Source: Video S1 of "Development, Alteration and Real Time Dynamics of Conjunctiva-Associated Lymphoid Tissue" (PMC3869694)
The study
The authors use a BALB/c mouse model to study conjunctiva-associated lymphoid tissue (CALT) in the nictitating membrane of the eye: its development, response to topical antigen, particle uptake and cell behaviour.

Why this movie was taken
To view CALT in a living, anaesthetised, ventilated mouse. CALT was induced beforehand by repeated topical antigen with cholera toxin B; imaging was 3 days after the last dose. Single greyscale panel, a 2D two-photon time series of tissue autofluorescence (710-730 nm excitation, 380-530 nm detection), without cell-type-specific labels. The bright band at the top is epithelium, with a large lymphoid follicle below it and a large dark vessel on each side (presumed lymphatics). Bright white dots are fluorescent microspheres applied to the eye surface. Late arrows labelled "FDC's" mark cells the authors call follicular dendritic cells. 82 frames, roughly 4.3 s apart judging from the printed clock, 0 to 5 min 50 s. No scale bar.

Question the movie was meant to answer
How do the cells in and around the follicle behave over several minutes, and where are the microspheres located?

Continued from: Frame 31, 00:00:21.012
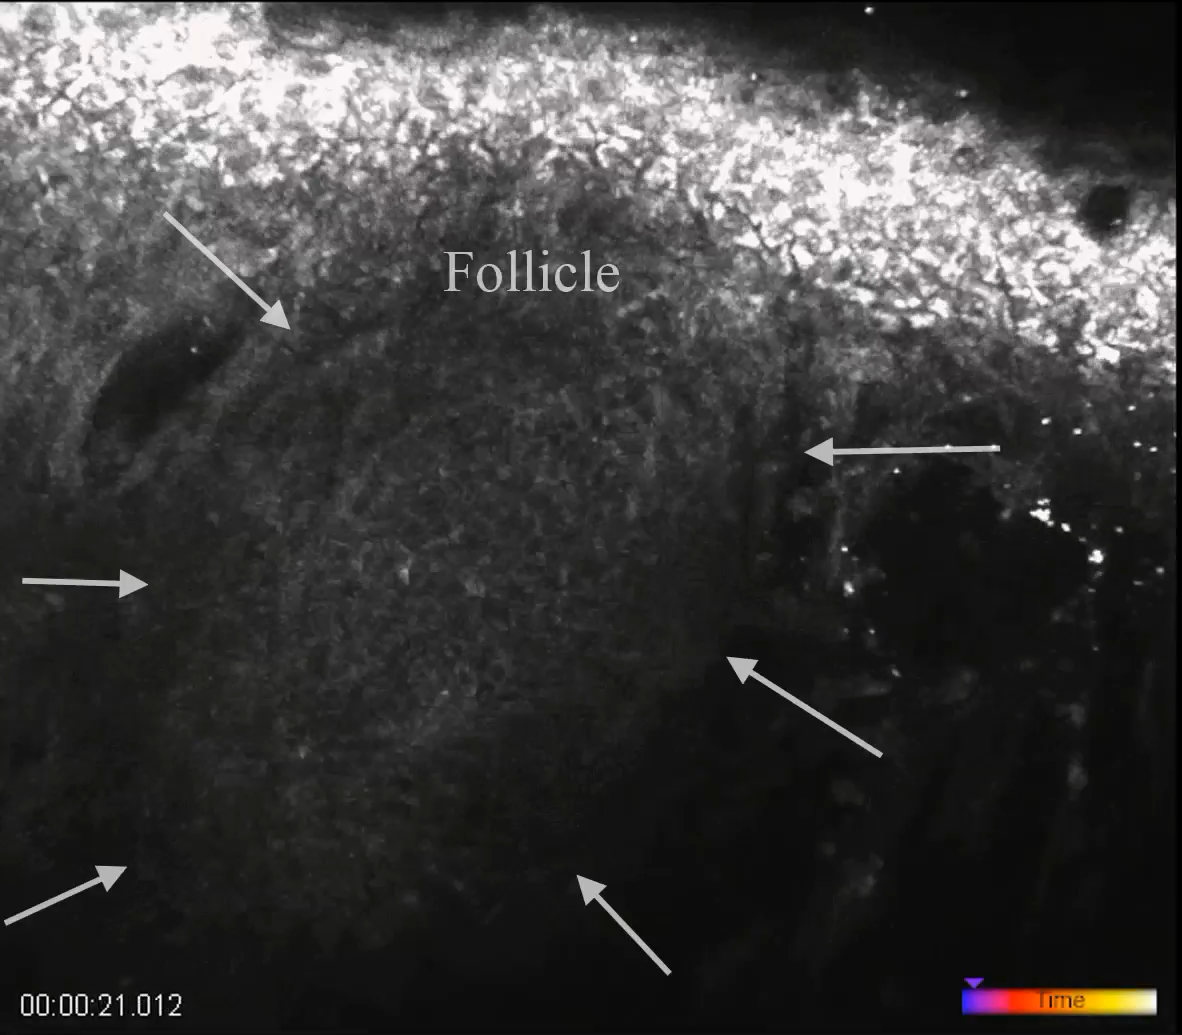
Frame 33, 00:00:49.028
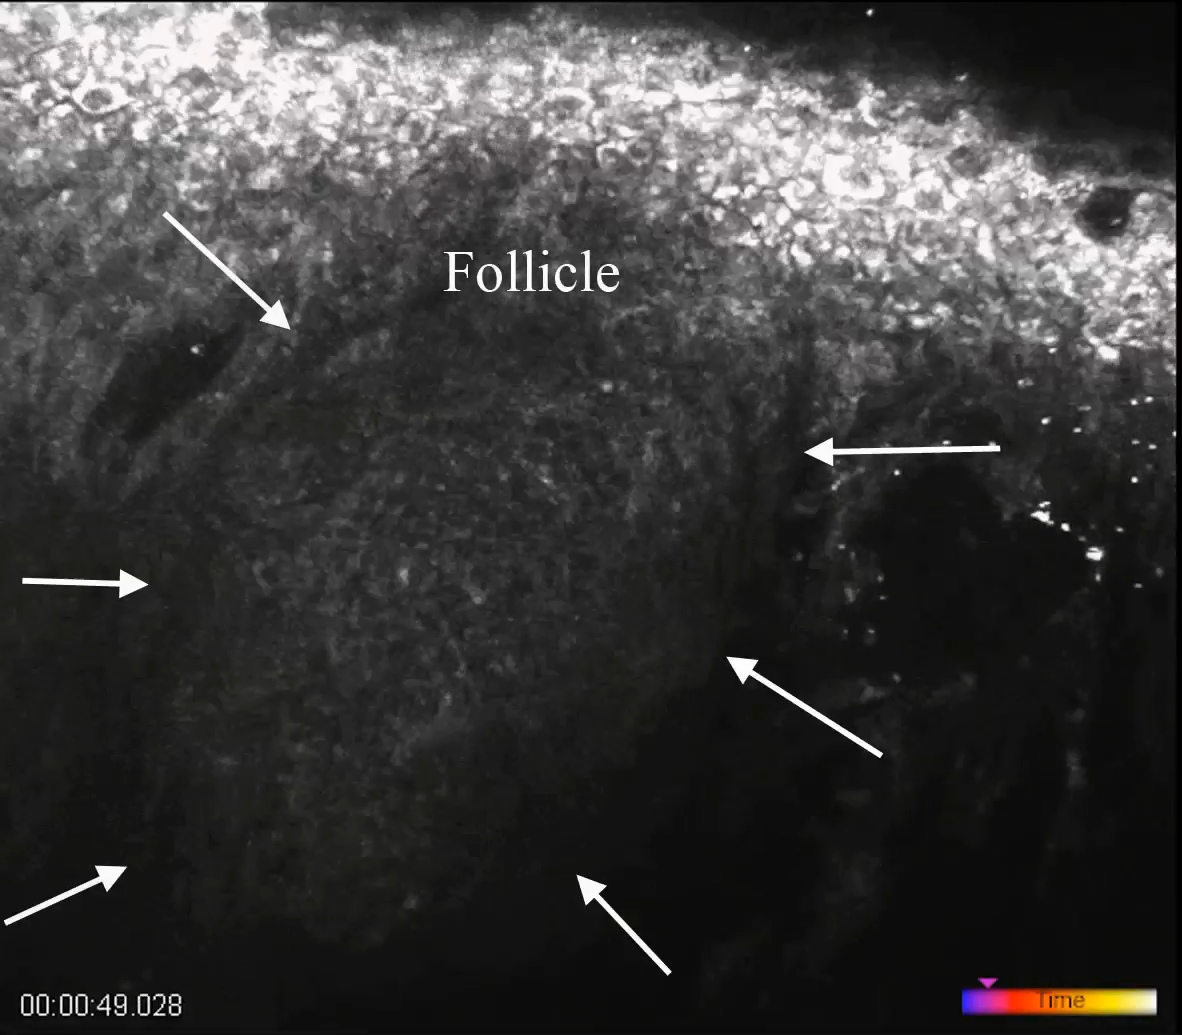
The lone microsphere in one presumed lymphatic appears tethered: it brightens again at almost the same place beside the wall, so its earlier dimming was probably a loss of focus, not departure. A particle free in flowing lymph should have been carried off within 28 seconds. The clusters on the far rim of the other vessel also hold. Along that vessel's near rim and under the adjoining epithelium the spheres form a partly different pattern, but this need not mean fresh uptake.

The tissue probably shifted through the focal plane, mostly after 0:35. By 0:49 epithelial cells show bright cytoplasm around dark, probably nuclear centres, while rounded bodies deep beside the vessel fade. Epithelial cells could hardly reorganise together so quickly.

In the follicle, both central brighter cells stay put, as expected of stroma or resting phagocytes; the one that had faded is distinct again by 0:35. The grain between them again changes more than the epithelium does, which fits crawling lymphocytes, although no single cell can be followed by eye here.

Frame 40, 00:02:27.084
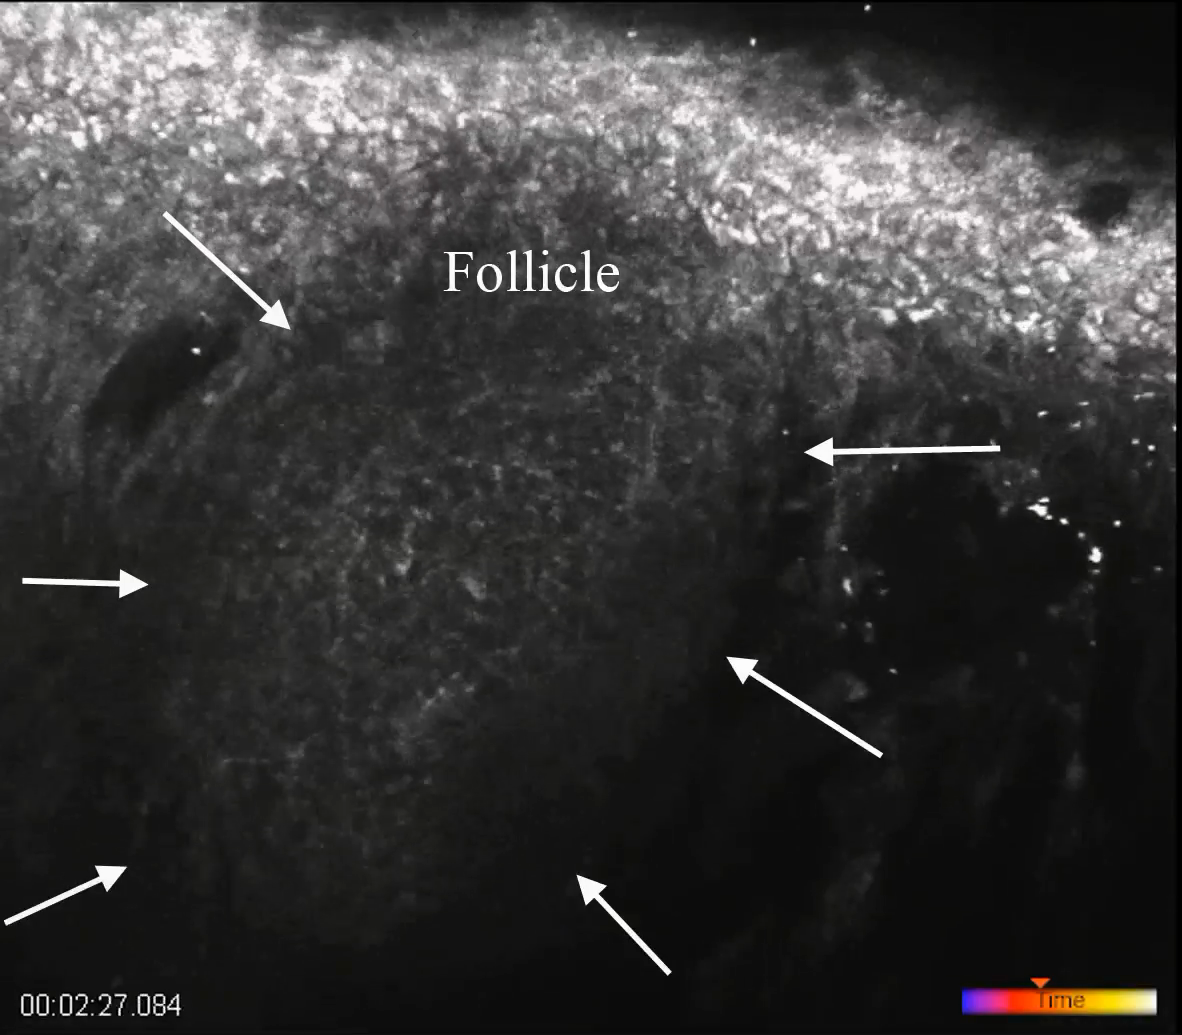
The follicle's stable framework comes into clearer view: brighter strands and irregular cells now form a loose meshwork among dim, packed cells that are probably lymphocytes. The central bright cell holds its place for these 98 seconds; its neighbour weakens near 1:31 and is sharp again at the same site by 2:27, and the low strand sharpens where a faint patch already lay. Fixed structures moving through focus explain this better than cells arriving or extending processes. A follicular dendritic cell network would look like this, holding antigen where passing B cells can test it, but other stroma or phagocytes remain possible.

Epithelial cells lose their crisp outlines progressively and the cavity finally narrows, so slow tissue drift probably underlies both changes.

The lone microsphere stays beside its vessel wall, and the far-rim chain in the other keeps its order, strengthening the case for retention. A spot between that vessel and the follicle brightens in place without a visible approach, again favouring focus over cell-carried delivery.

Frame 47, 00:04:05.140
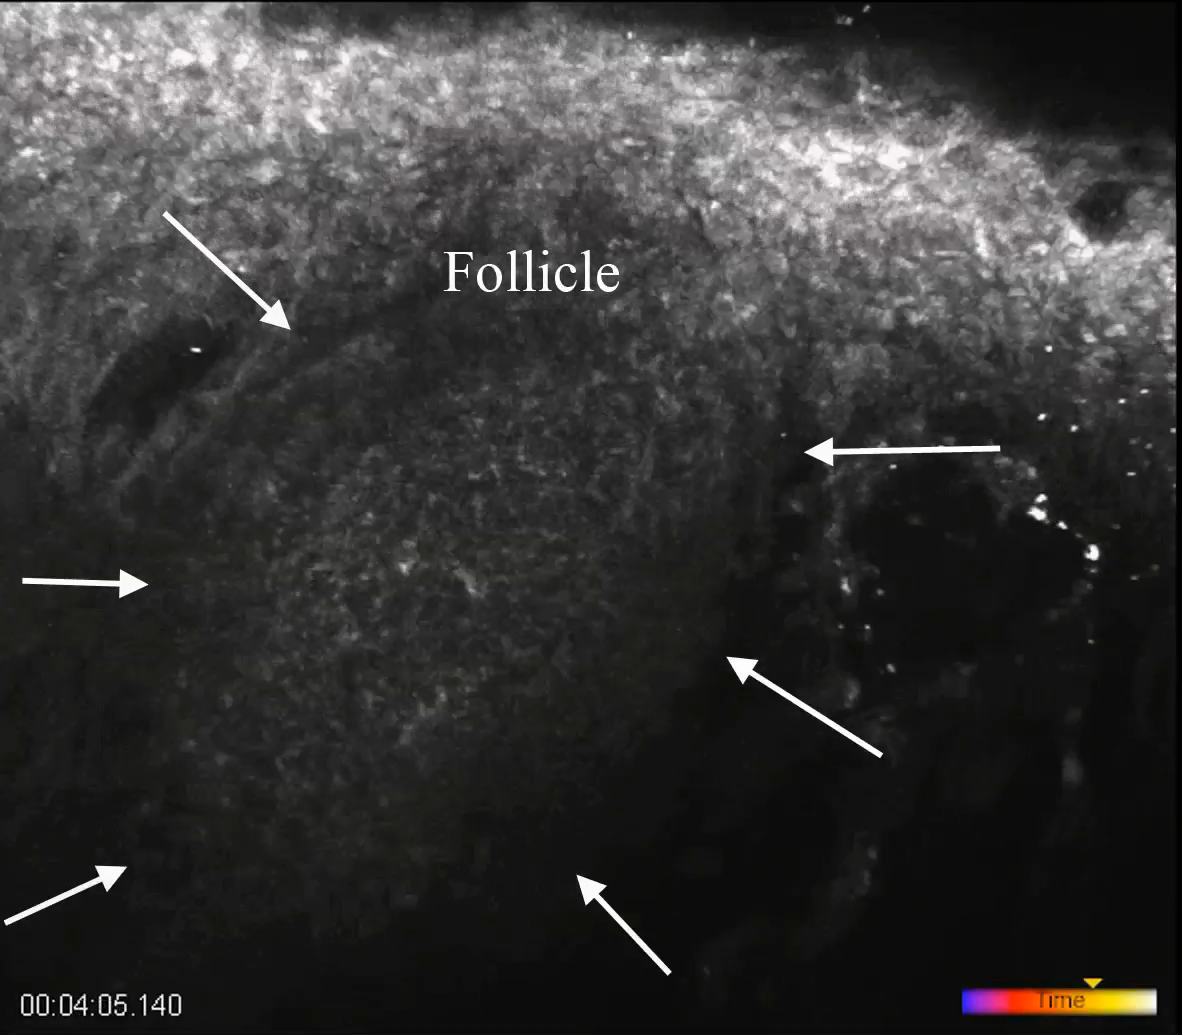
The follicle's framework stays anchored while its upper margin comes back into clearer view. The two bright cells near the centre keep their positions and spacing for another 98 seconds, as expected of follicular dendritic cells, other stroma or resting phagocytes. The low strand persists to 3:51, then softens, more likely leaving focus than retracting.

A dark curved band over the follicle's shoulder, running from beside the smaller presumed lymphatic with parallel strands alongside, becomes distinct again by about 3:50. The same band was visible between 0:21 and 1:31, so it is a standing structure that left and re-entered focus. It could be a thin lymphatic branch or a matrix-lined cleft. Lymphatics commonly border follicles in other mucosal lymphoid tissue, giving fluid and cells a way out, but no flow or exit is visible here.

Microspheres remain held: the far-rim chain, the lone sphere in the smaller vessel and the spot beside the follicle all stay put, so retention is not confined to one wall. Deep epithelial cells lose their bright outlines, mostly after 3:37, while the cavity reopens, pointing to tissue drift rather than a coordinated metabolic change.

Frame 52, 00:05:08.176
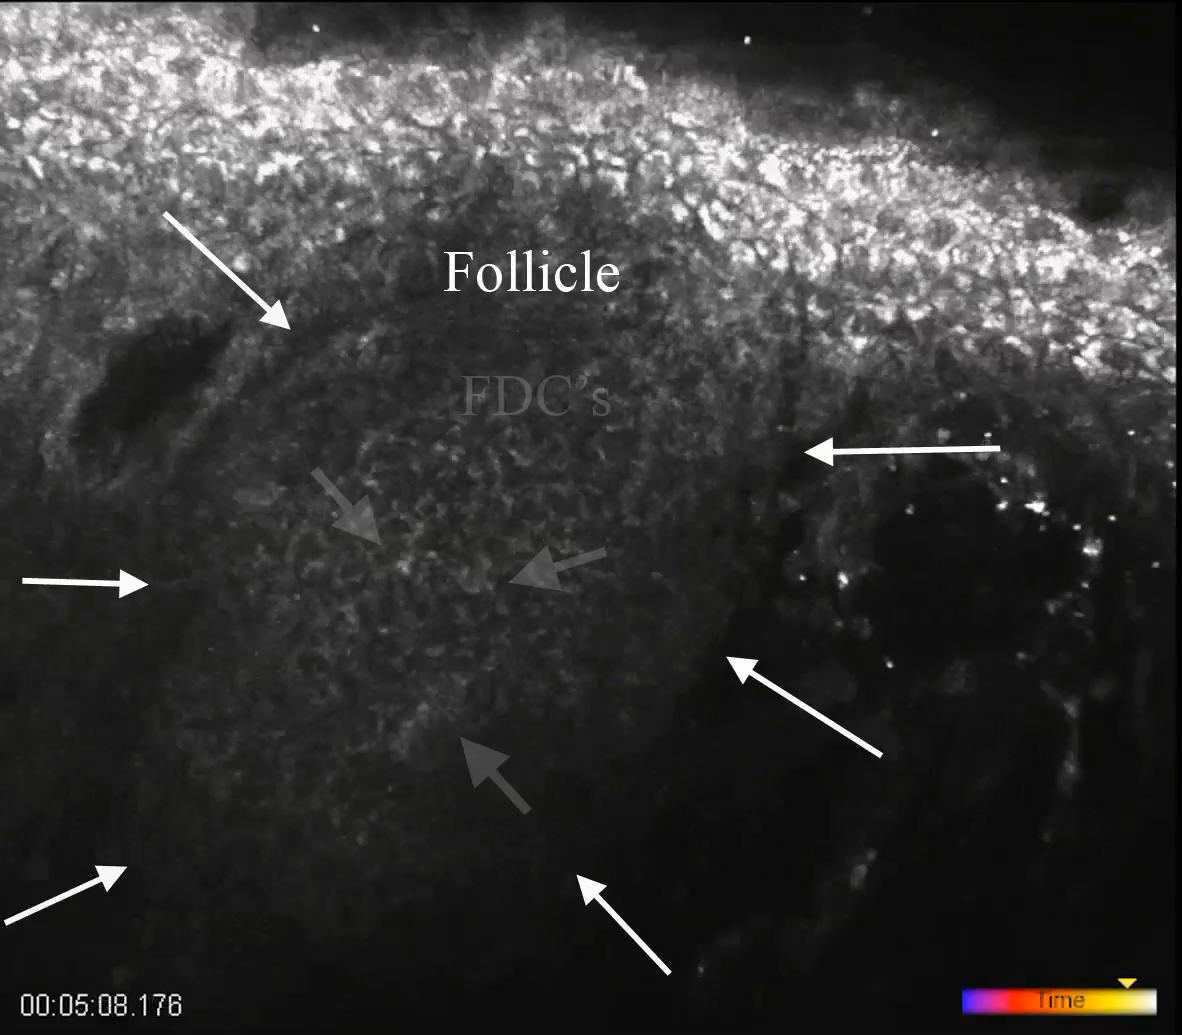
The cells that appear to form the follicle's fixed framework are now identified by the authors, whose fading-in arrows point to the two central bright cells and the low strand as follicular dendritic cells. Their behaviour fits: the central pair holds position for another minute, and the strand sharpens again by 4:26 where it had softened, supporting loss of focus over retraction. Follicular dendritic cells typically retain complement- and antibody-coated antigen and secrete CXCL13, which draws B cells among them. Without a marker, though, resting macrophages or other stroma remain possible.

The deeper epithelial cells sharpen from about 4:40, then the whole layer changes by 5:08 as the cavity loses its clear rim. The lone microsphere fades in two steps, by 4:54 and again by 5:08, leaving a faint trace at its site, and the spot beside the follicle dims in place over the same frames. Fading on the spot while the epithelium changes fits tissue slipping to another plane better than release into lymph. Far-rim spheres remain recognisable, and none is evident among the marked cells.

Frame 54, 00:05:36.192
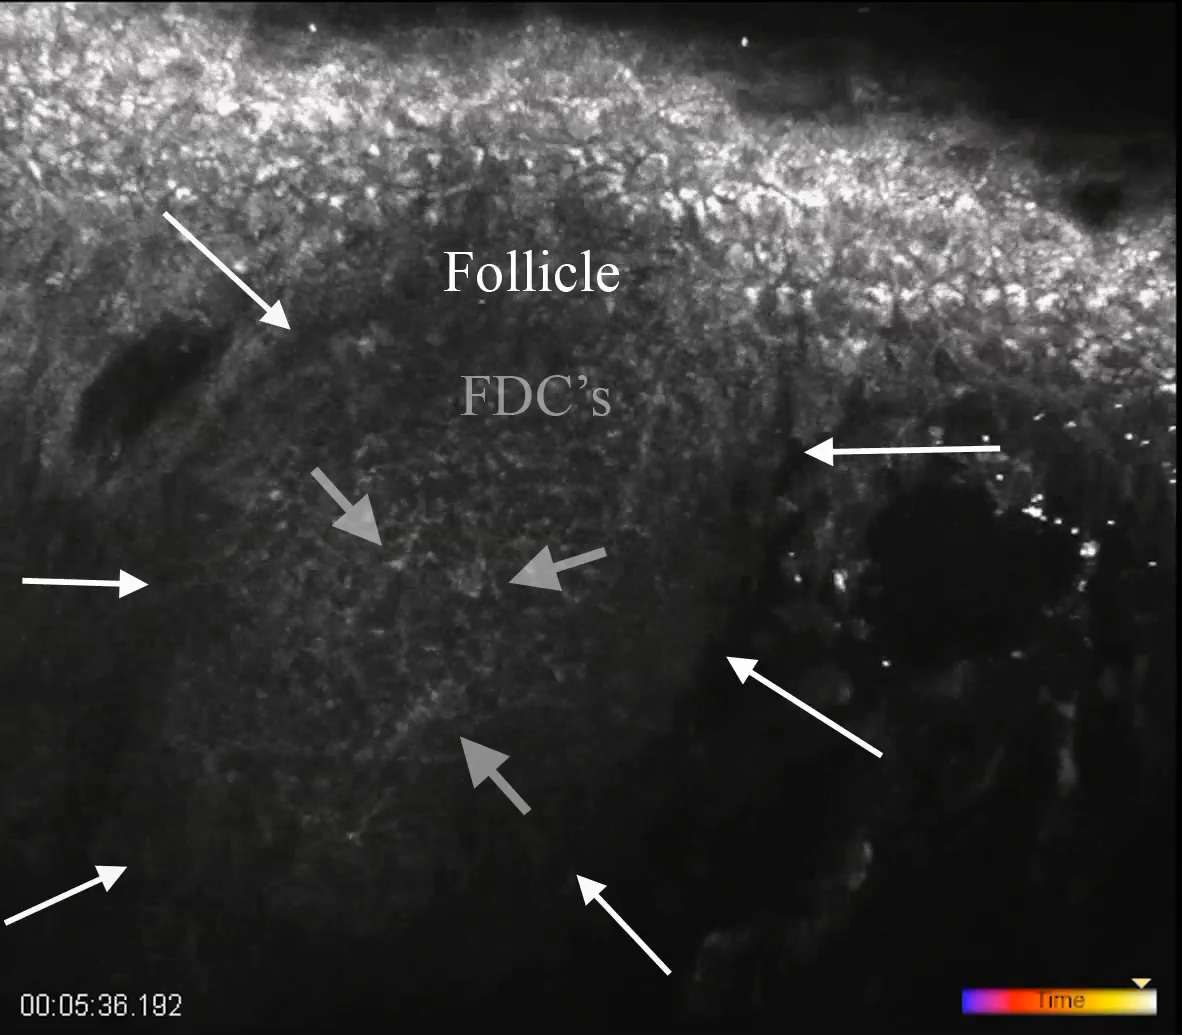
The follicle reveals more of its probable stromal scaffold: the central pair and low strand marked as follicular dendritic cells stay in place, while thin, branching strands become clearer between the dim cells. Below them, a faint spot becomes a short streak by 5:22 and a branched form by 5:36. It is probably an anchored cell with processes coming into focus, perhaps another follicular dendritic cell, though a dendritic cell, a macrophage or fibres could look similar. Branching shape fits the authors' identification but does not prove it.

Epithelial cells near the layer's base now stand out as a regular row while those above lose their crisp outlines, consistent with the focal plane still shifting rather than with cells rearranging. Several microspheres also appear beneath this epithelium by 5:36 without visible paths, so fresh uptake need not be invoked. The far- and near-rim clusters remain, again favouring retention, and no clear microsphere lies among the marked cells.

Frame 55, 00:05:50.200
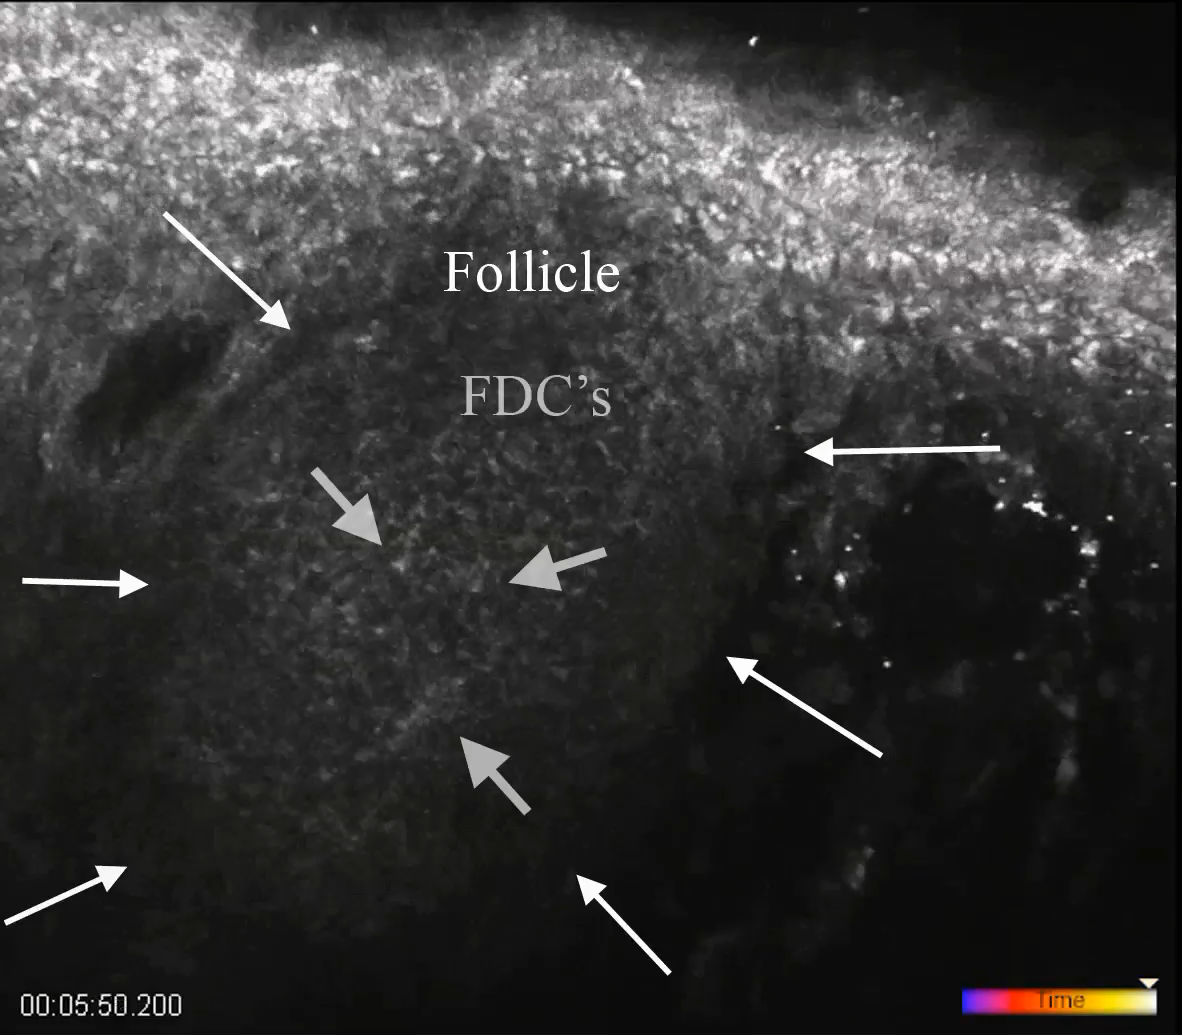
The follicle keeps its probable stromal scaffold to the end of the recording, although less of it is visible. The low strand marked as a follicular dendritic cell remains, softer, while the central pair merges into short bright fragments among dim, probably lymphocytic cells. The branched form below fades to faint streaks within 14 seconds. It probably left focus, so its brief visibility makes my suggestion of an anchored cell less secure.

The regular row of deep epithelial cells also breaks up into a different pattern, again faster than bound cells could plausibly rearrange and consistent with tissue moving through the focal plane.

The microsphere clusters on both rims of the larger presumed lymphatic keep their places, supporting retention by wall, matrix or slow phagocytes. Some spheres beneath the epithelium disappear. The spot at the follicle's margin, absent at 5:36, is back where it sat earlier, so it is the same retained particle returning to focus, not a delivery. None is clear among the marked cells. Across the recording the grain between the fixed cells changes faster than epithelium or vessel edge, which supports crawling lymphocytes, although single cells are hard to follow by eye.

